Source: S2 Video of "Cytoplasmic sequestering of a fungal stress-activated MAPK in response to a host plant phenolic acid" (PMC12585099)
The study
The authors work on Cochliobolus heterostrophus, the fungus that causes southern corn leaf blight of maize. They ask how its stress-activated MAP kinase Hog1 responds to ferulic acid (FA), a phenolic compound abundant in maize, using tagged proteins, microscopy, proteomics and mutants.

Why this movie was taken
It follows two proteins together in live, unfixed cells after the medium is replaced with medium containing FA dissolved in DMSO (2.5 mM in the general methods; the dose is not given for this movie). A companion movie shows the DMSO solvent control. Green is Hog1:GFP, expressed from its own locus; red is Puf2:tdTomato, a fusion of an RNA-binding pumilio-domain protein used as a stress granule marker. Overlap of the two appears yellow to orange. Spinning disk confocal, single merged panel, 7 frames, one every 10 min over 1 h; printed clock 0:00:00 to 1:00:00. Scale bar 5 µm.

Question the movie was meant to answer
During an hour in FA, does the distribution or brightness of Hog1 and of Puf2 change, when, and how do their locations compare?

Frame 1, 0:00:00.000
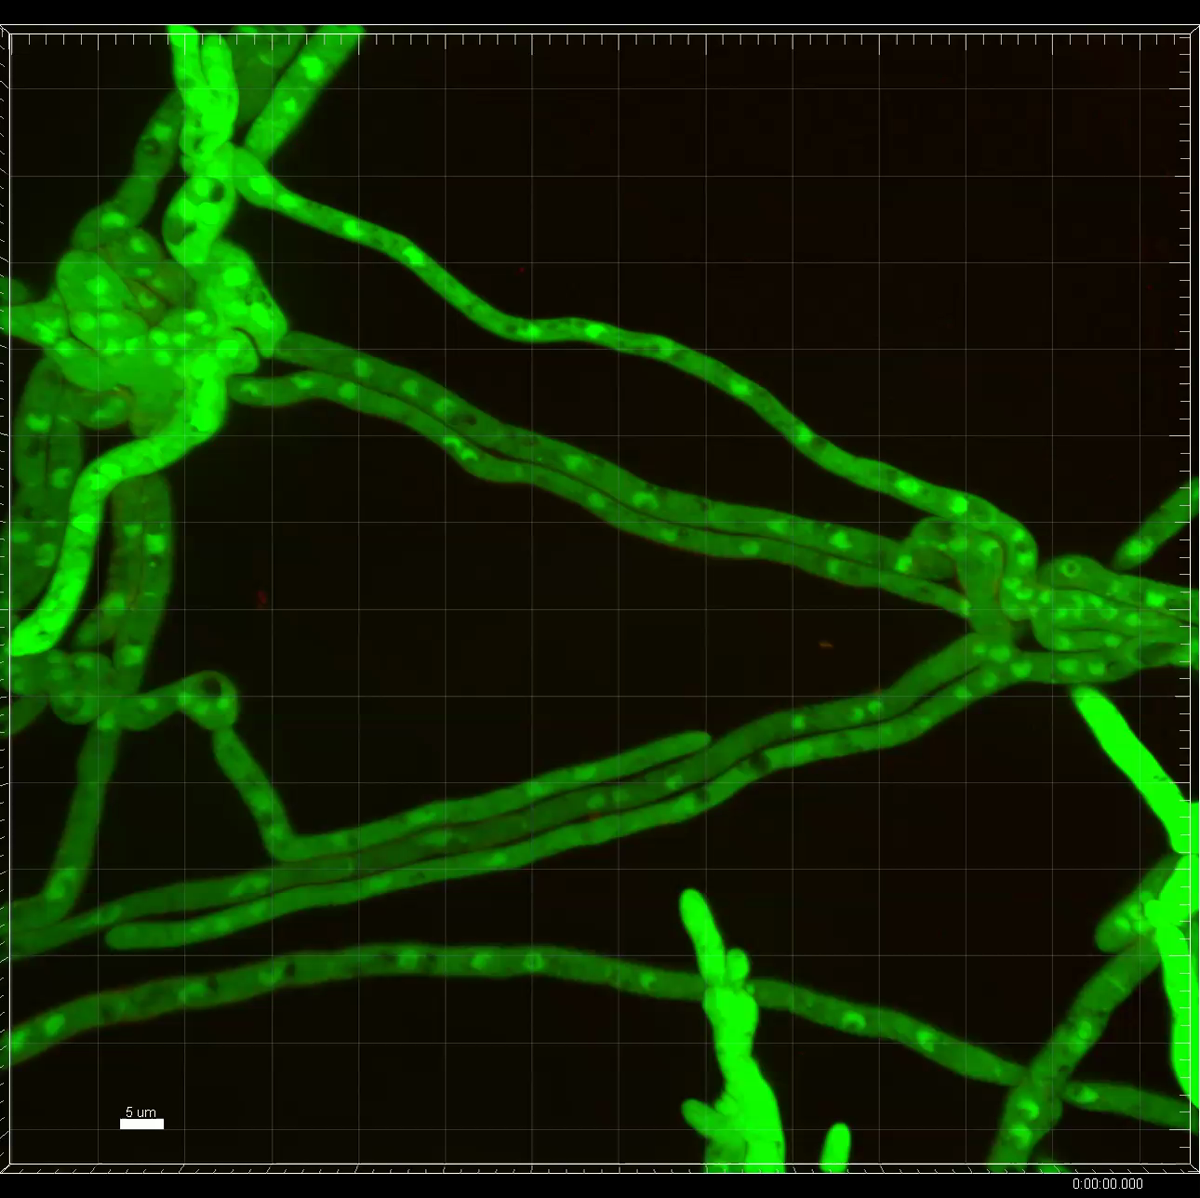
These are living hyphae of *C. heterostrophus*, a filamentous fungus whose tubular compartments share cytoplasm and hold many nuclei. Hog1 is a MAP kinase. In yeast, high osmolarity leads an upstream kinase to phosphorylate Hog1, which then accumulates in nuclei and changes transcription. In this fungus ferulic acid, a maize phenolic the pathogen meets in its host, instead causes rapid loss of a basal Hog1 phosphorylation [PMC7910936], so a wave of nuclear import is not a safe expectation here. Puf2 binds RNA. Stress granules are condensates of untranslated mRNA and protein that typically form when translation initiation falls, so Puf2 gathering into foci would suggest that mRNAs are being sequestered.

At the start, Hog1 fills the cytoplasm and is enriched in rounded bodies, about 1–2 µm wide, repeated along each hypha. Their size and spacing suggest nuclei, though no nuclear marker confirms this. Dark rounded areas that exclude Hog1 are probably vacuoles. Some hyphae in the solvent control also start with such enriched bodies, so partly nuclear Hog1 is probably the basal state. Puf2 is barely above background inside the hyphae and forms no clear granules; the faint signal tracing some hyphal edges could be wall autofluorescence. Strong Hog1 signal could mask weak Puf2. Hog1 level varies widely between hyphae, and the brightest are saturated, so the dimmer hyphae will be more informative.

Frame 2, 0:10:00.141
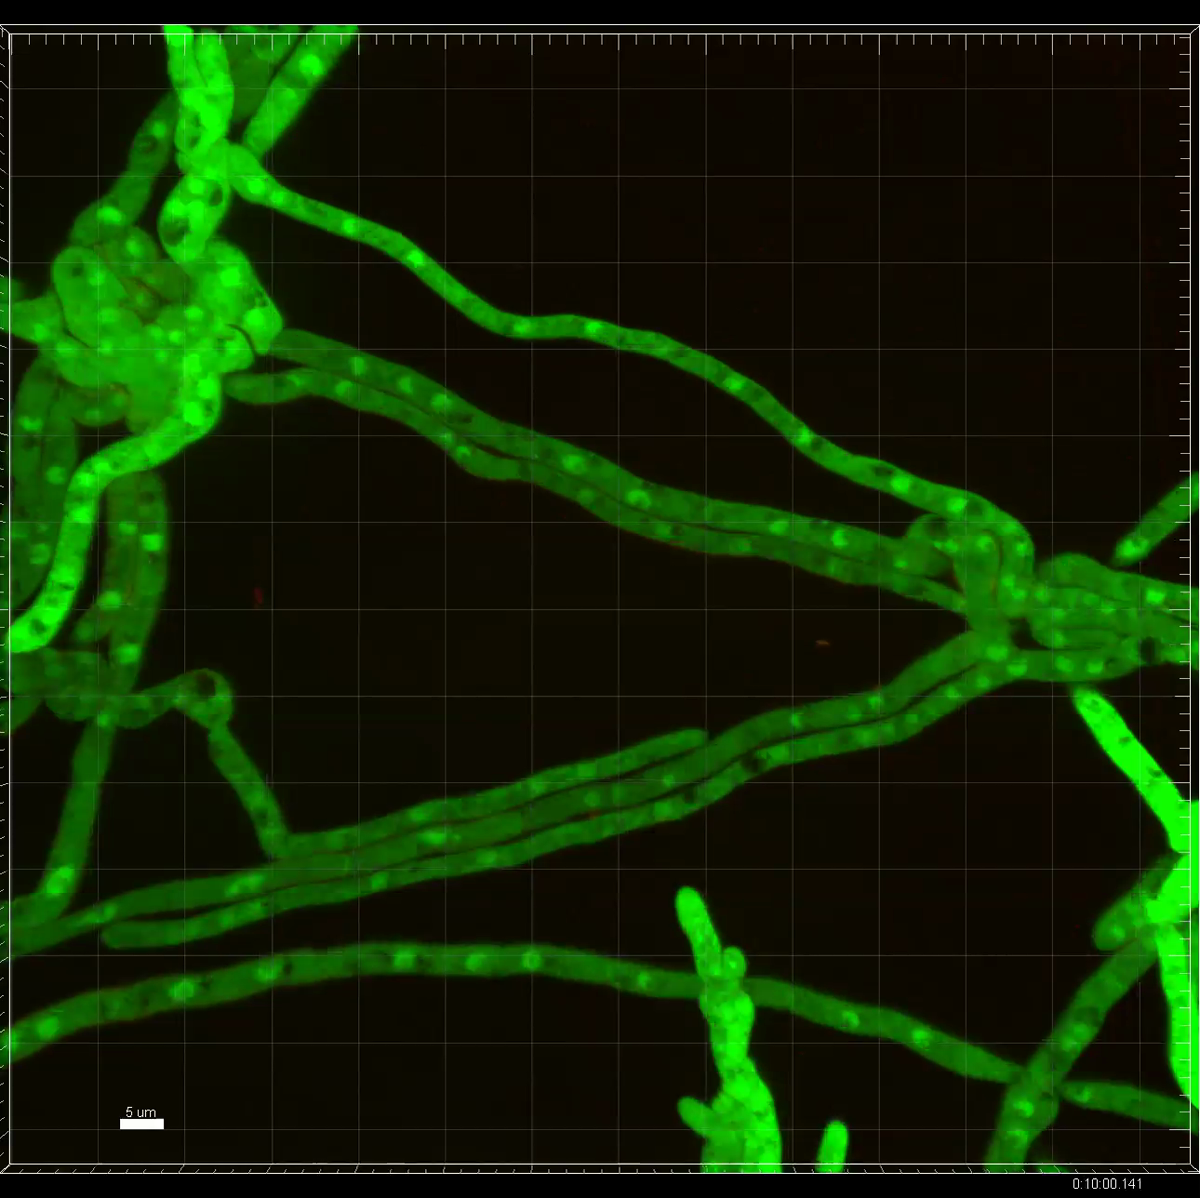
Hog1 has not clearly relocated after ten minutes, but hyphae are starting to differ. The kinase still fills the cytoplasm and remains enriched in the same presumed nuclei. A few stand out more sharply, as in the long lower hypha, where they rise from about 1.5 to 1.7 times the surrounding cytoplasm; others are fainter, so there is no consistent wave of nuclear import. Hog1 signal falls by roughly a tenth to a quarter in many hyphae, including the thin hypha and the outer hyphae of the lower bundle. It holds steady in the long lower hypha and rises slightly in the part of the bundle's middle hypha toward the lower left. Bleaching alone would not produce opposite changes side by side, although a small focus shift could contribute.

Puf2 shows no granules inside the hyphae, so there is no visible sign of mRNA being gathered into stress granules.

The free hyphal tips have not measurably extended. Actively growing fungal hyphae often advance micrometres in this time, so polarised growth is probably paused or very slow. Ferulic acid, the medium change or imaging could each be responsible, or these tips may already have been inactive.

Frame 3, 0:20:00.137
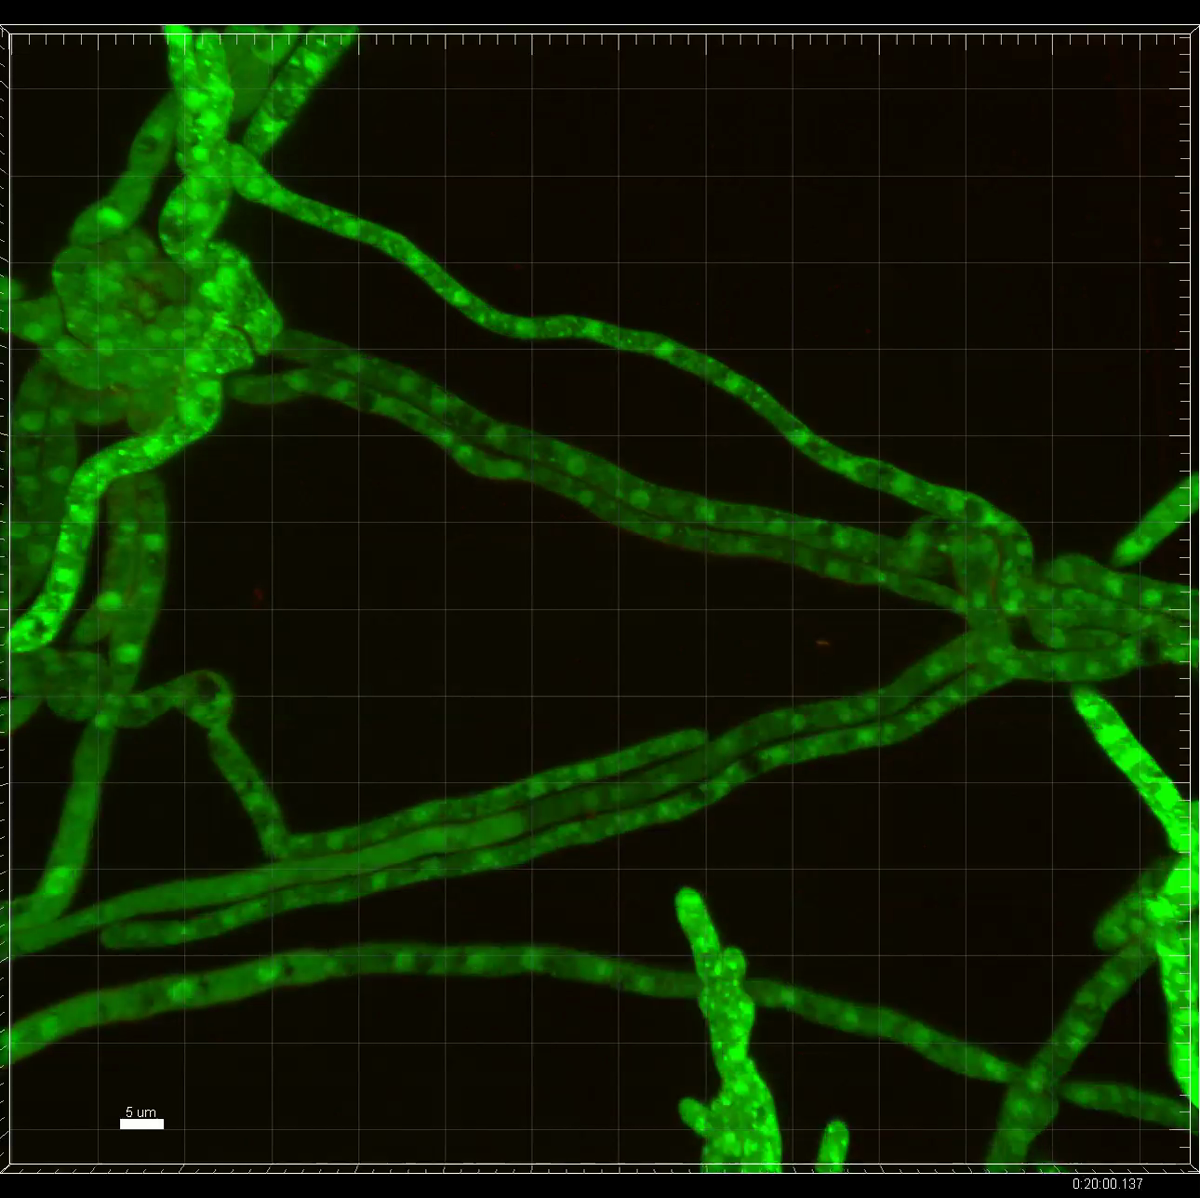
Hog1 has begun to gather into small cytoplasmic foci, the first clear redistribution in this movie. In the strongly expressing hyphae, including the thin hypha leaving the upper knot, cytoplasm that was nearly smooth at ten minutes now holds many submicrometre puncta, while the larger presumed nuclei remain enriched. Part of the kinase is therefore probably joining condensates or membrane-bound structures rather than moving wholesale into nuclei. Falling brightness may help reveal the foci, but the thin hypha was not saturated before, so new assembly is likely. Dimmer hyphae, such as the pair and the outer hyphae of the bundle, show fewer and fainter ones. Puf2 forms no visible foci, so these puncta cannot yet be called stress granules.

Some compartments behave differently. In the middle hypha of the lower bundle, one compartment keeps brightening and forms no foci; its cytoplasm is now smoother and its presumed nuclei stand out less, though they are still visible. The left part of the long lower hypha has also become brighter than the rest of that hypha, with its nuclei clear. Both changes stop sharply, probably at septa with closed pores. Neighbouring compartments thus no longer share one cytoplasmic state. Partial release of Hog1 from nuclei, or Hog1 accumulation in a sealed compartment, could explain the brighter cytoplasm.

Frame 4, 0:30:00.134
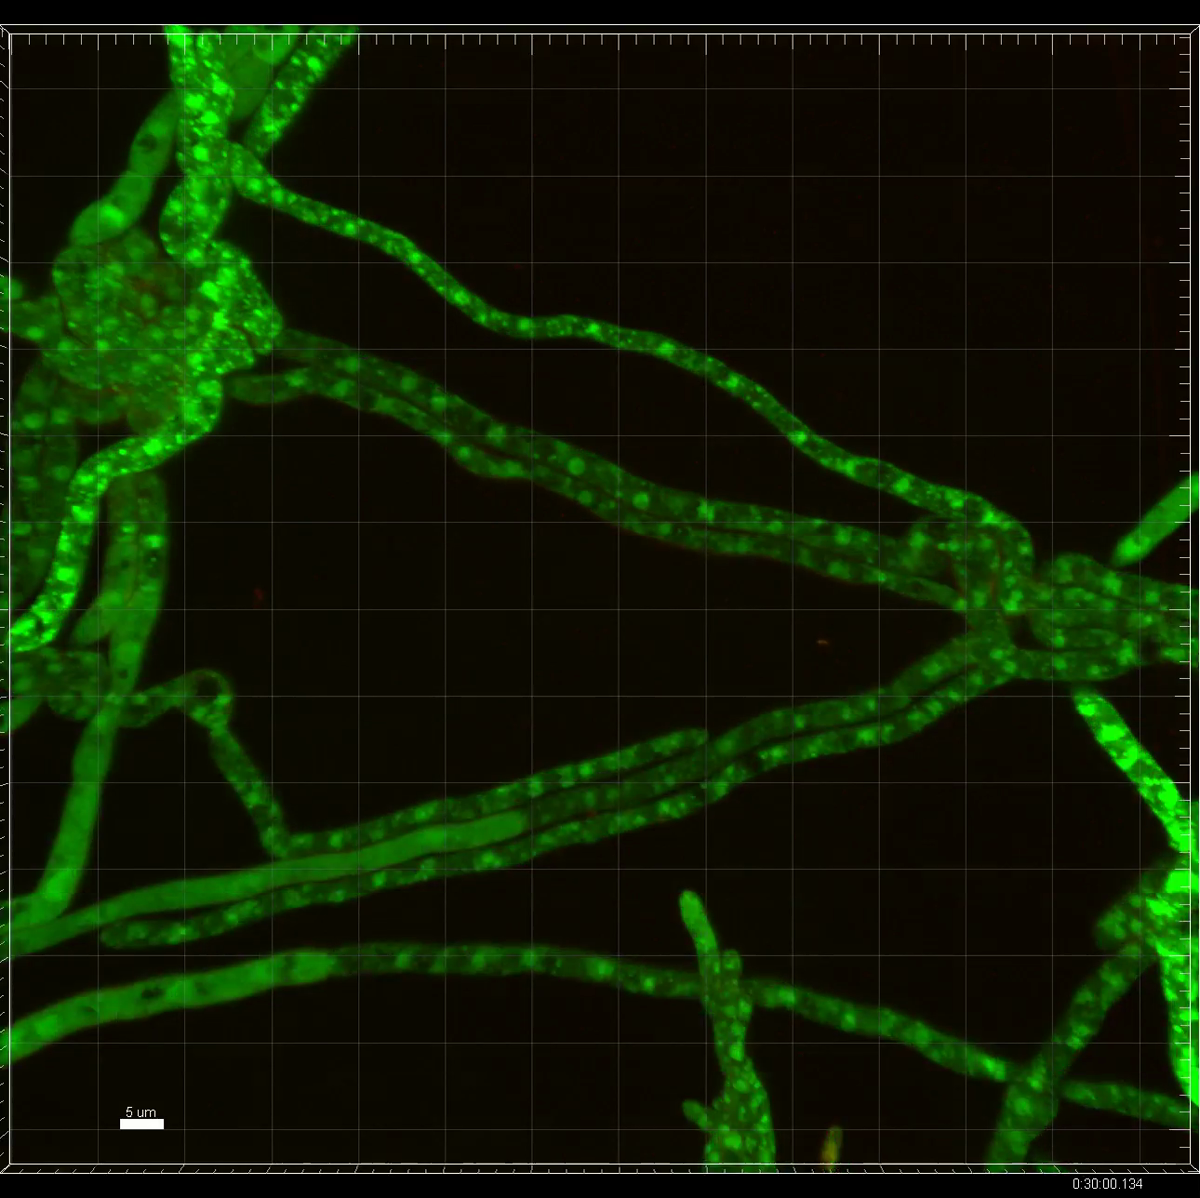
Hog1 is condensing further in some compartments while brightening without foci in others. Cytoplasmic foci are now dense in the strongly expressing hyphae and also clearer in several dimmer ones, as smooth cytoplasm turns granular around still-enriched presumed nuclei. Puf2 forms no matching foci, so these assemblies still lack stress granule evidence.

The focus-free state is now distinct in several places: the left part of the long lower hypha, the middle compartment of the bundle, and compartments below and beside the upper knot. In the long lower hypha its edge is sharp, probably a septum with a closed pore, beyond which Hog1 is dimmer and punctate. Vacuole-like gaps persist on the bright side. The presumed nuclei there are less contrasted than at twenty minutes, but remain visible above the raised cytoplasm. General membrane breakdown is therefore unlikely, and nuclear retention is at most partly weakened.

A short tip at the lower edge has narrowed by about a third and lost most Hog1 signal, suggesting lysis. Its yellowish residue could be Puf2 or autofluorescence. The neighbouring branched hypha, which carried foci at twenty minutes, has also begun to fail: it has narrowed and lost around 40% of its Hog1 signal, perhaps through leakage.

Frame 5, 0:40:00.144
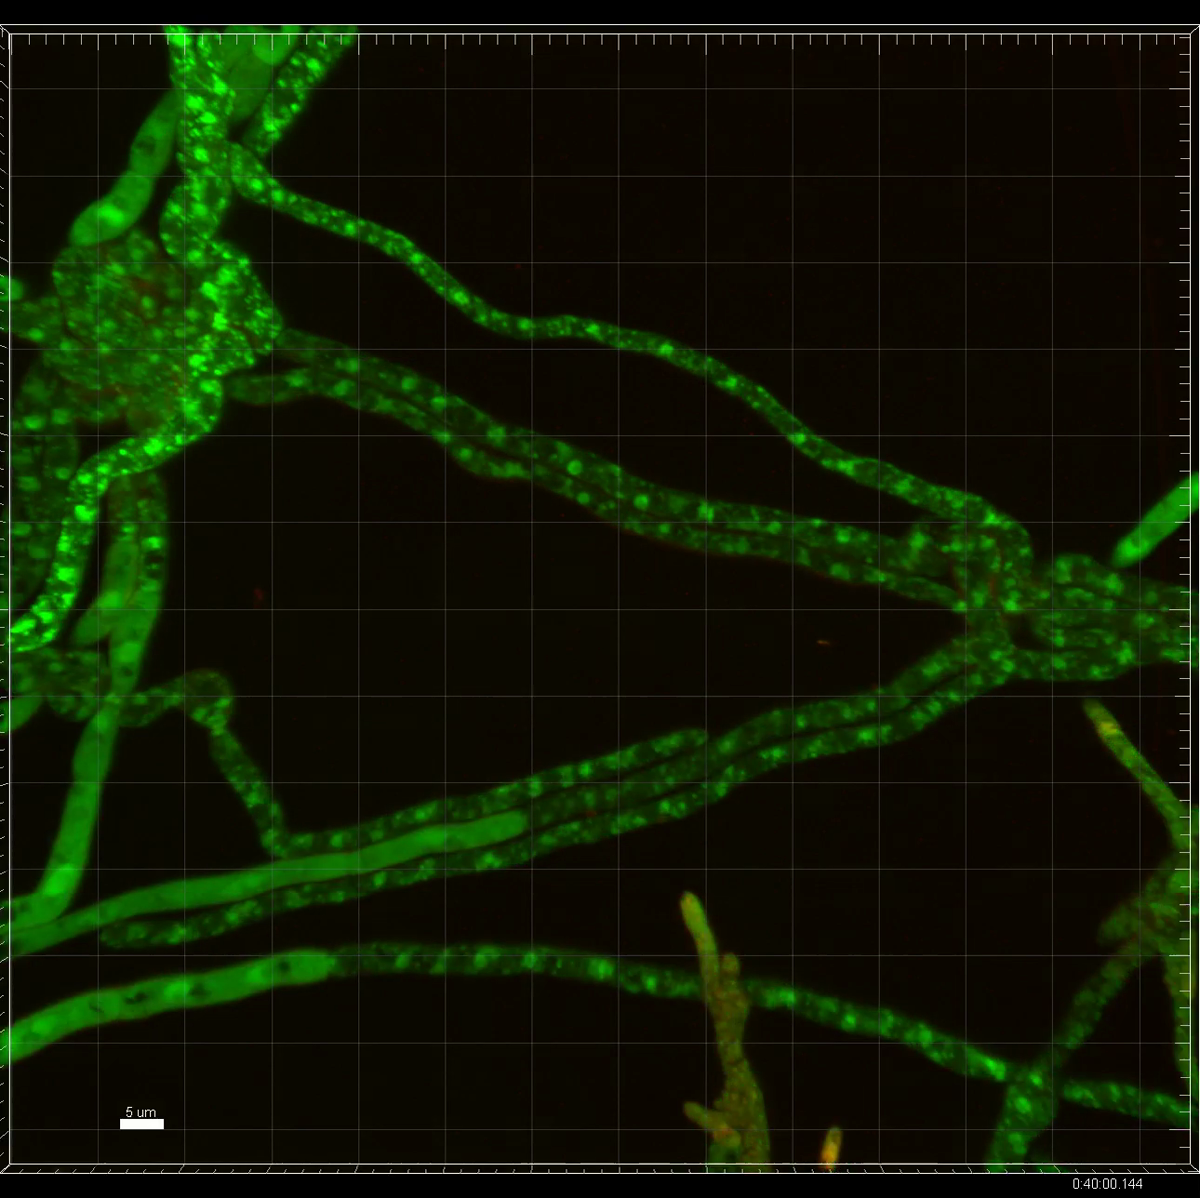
Whole hyphae are now failing. The most strongly expressing hypha at the right, which still had bright presumed nuclei at thirty minutes, has within ten minutes lost about half or more of its Hog1 signal and narrowed by about a third. The branched hypha below, already dim and narrower at thirty minutes, has lost more Hog1 and its remaining pattern. Both had assembled Hog1 foci beforehand, so condensation does not ensure survival. Rapid loss of soluble protein with shrinkage suggests plasma membrane rupture and turgor loss, far too abrupt for bleaching while neighbours stay bright. No brighter, focus-free phase was caught before this collapse, whereas the focus-free compartments keep their width and their Hog1, so these may be separate fates.

The collapsed hyphae have gained a mostly diffuse signal in the Puf2 channel. It could be Puf2, but broad autofluorescence of dying cells is equally plausible; overlap with residual Hog1 there is not evidence of stress granules.

In surviving hyphae, including the dim paired ones, Hog1 foci are sharper between the presumed nuclei, with no matching Puf2 foci visible. Hog1 condensation is therefore advancing in cells that still look intact.

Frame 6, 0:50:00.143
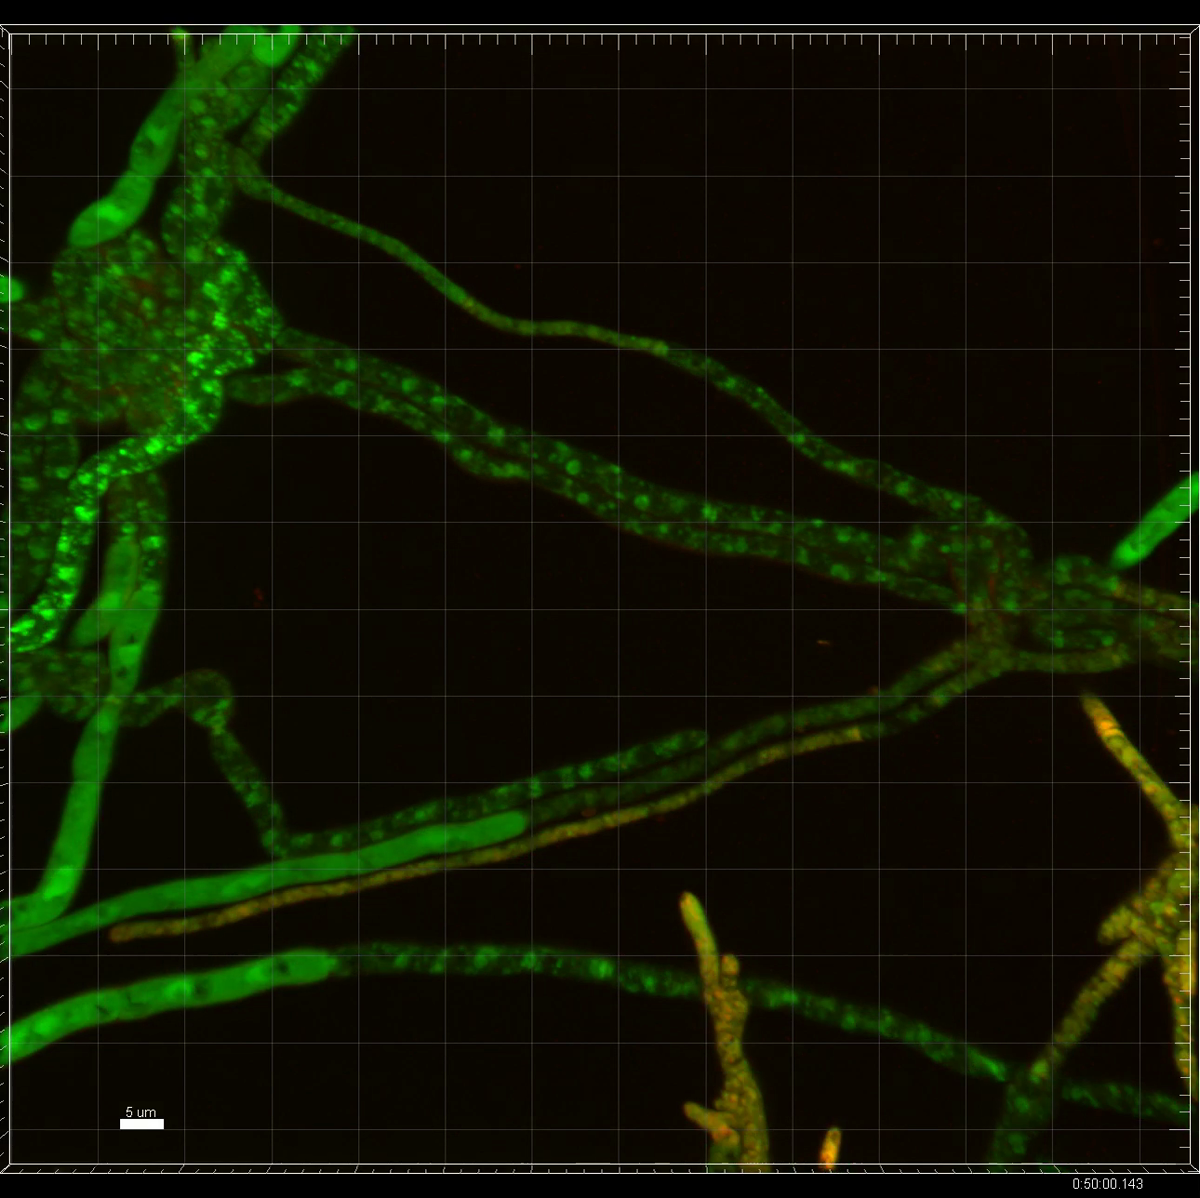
Collapse is spreading through more of the hyphae that had assembled Hog1 foci. The thin hypha leaving the upper knot has narrowed by about a third and lost its foci and nuclear enrichment over its upper half, while its far end stays patterned. The lowest hypha of the bundle has shrunk from about 2.5 to 1.7 µm along most of its length. The bright hypha entering the knot from above has lost about 40% of its Hog1 signal and many of its sharp foci without obvious narrowing, so protein loss or quenching can begin before shrinkage is visible. The shrunken hyphae probably lost turgor and soluble protein. Because the foci disappear with the cytoplasmic signal, they probably dissolve or are degraded rather than persisting as insoluble aggregates.

Signal in the Puf2 channel keeps rising in hyphae that had already collapsed, where it is now patchy, and has begun to rise in the newly narrowed ones. New synthesis there is unlikely, so autofluorescence, perhaps from oxidised phenolics, is a strong candidate. Concentration of existing Puf2 by shrinkage could contribute. Overlap with residual Hog1 still does not establish stress granules.

The focus-free compartments remain bright and full-width beside failing neighbours, supporting a separate fate, probably isolated by plugged septa. In the paired hyphae, foci and presumed nuclei persist.

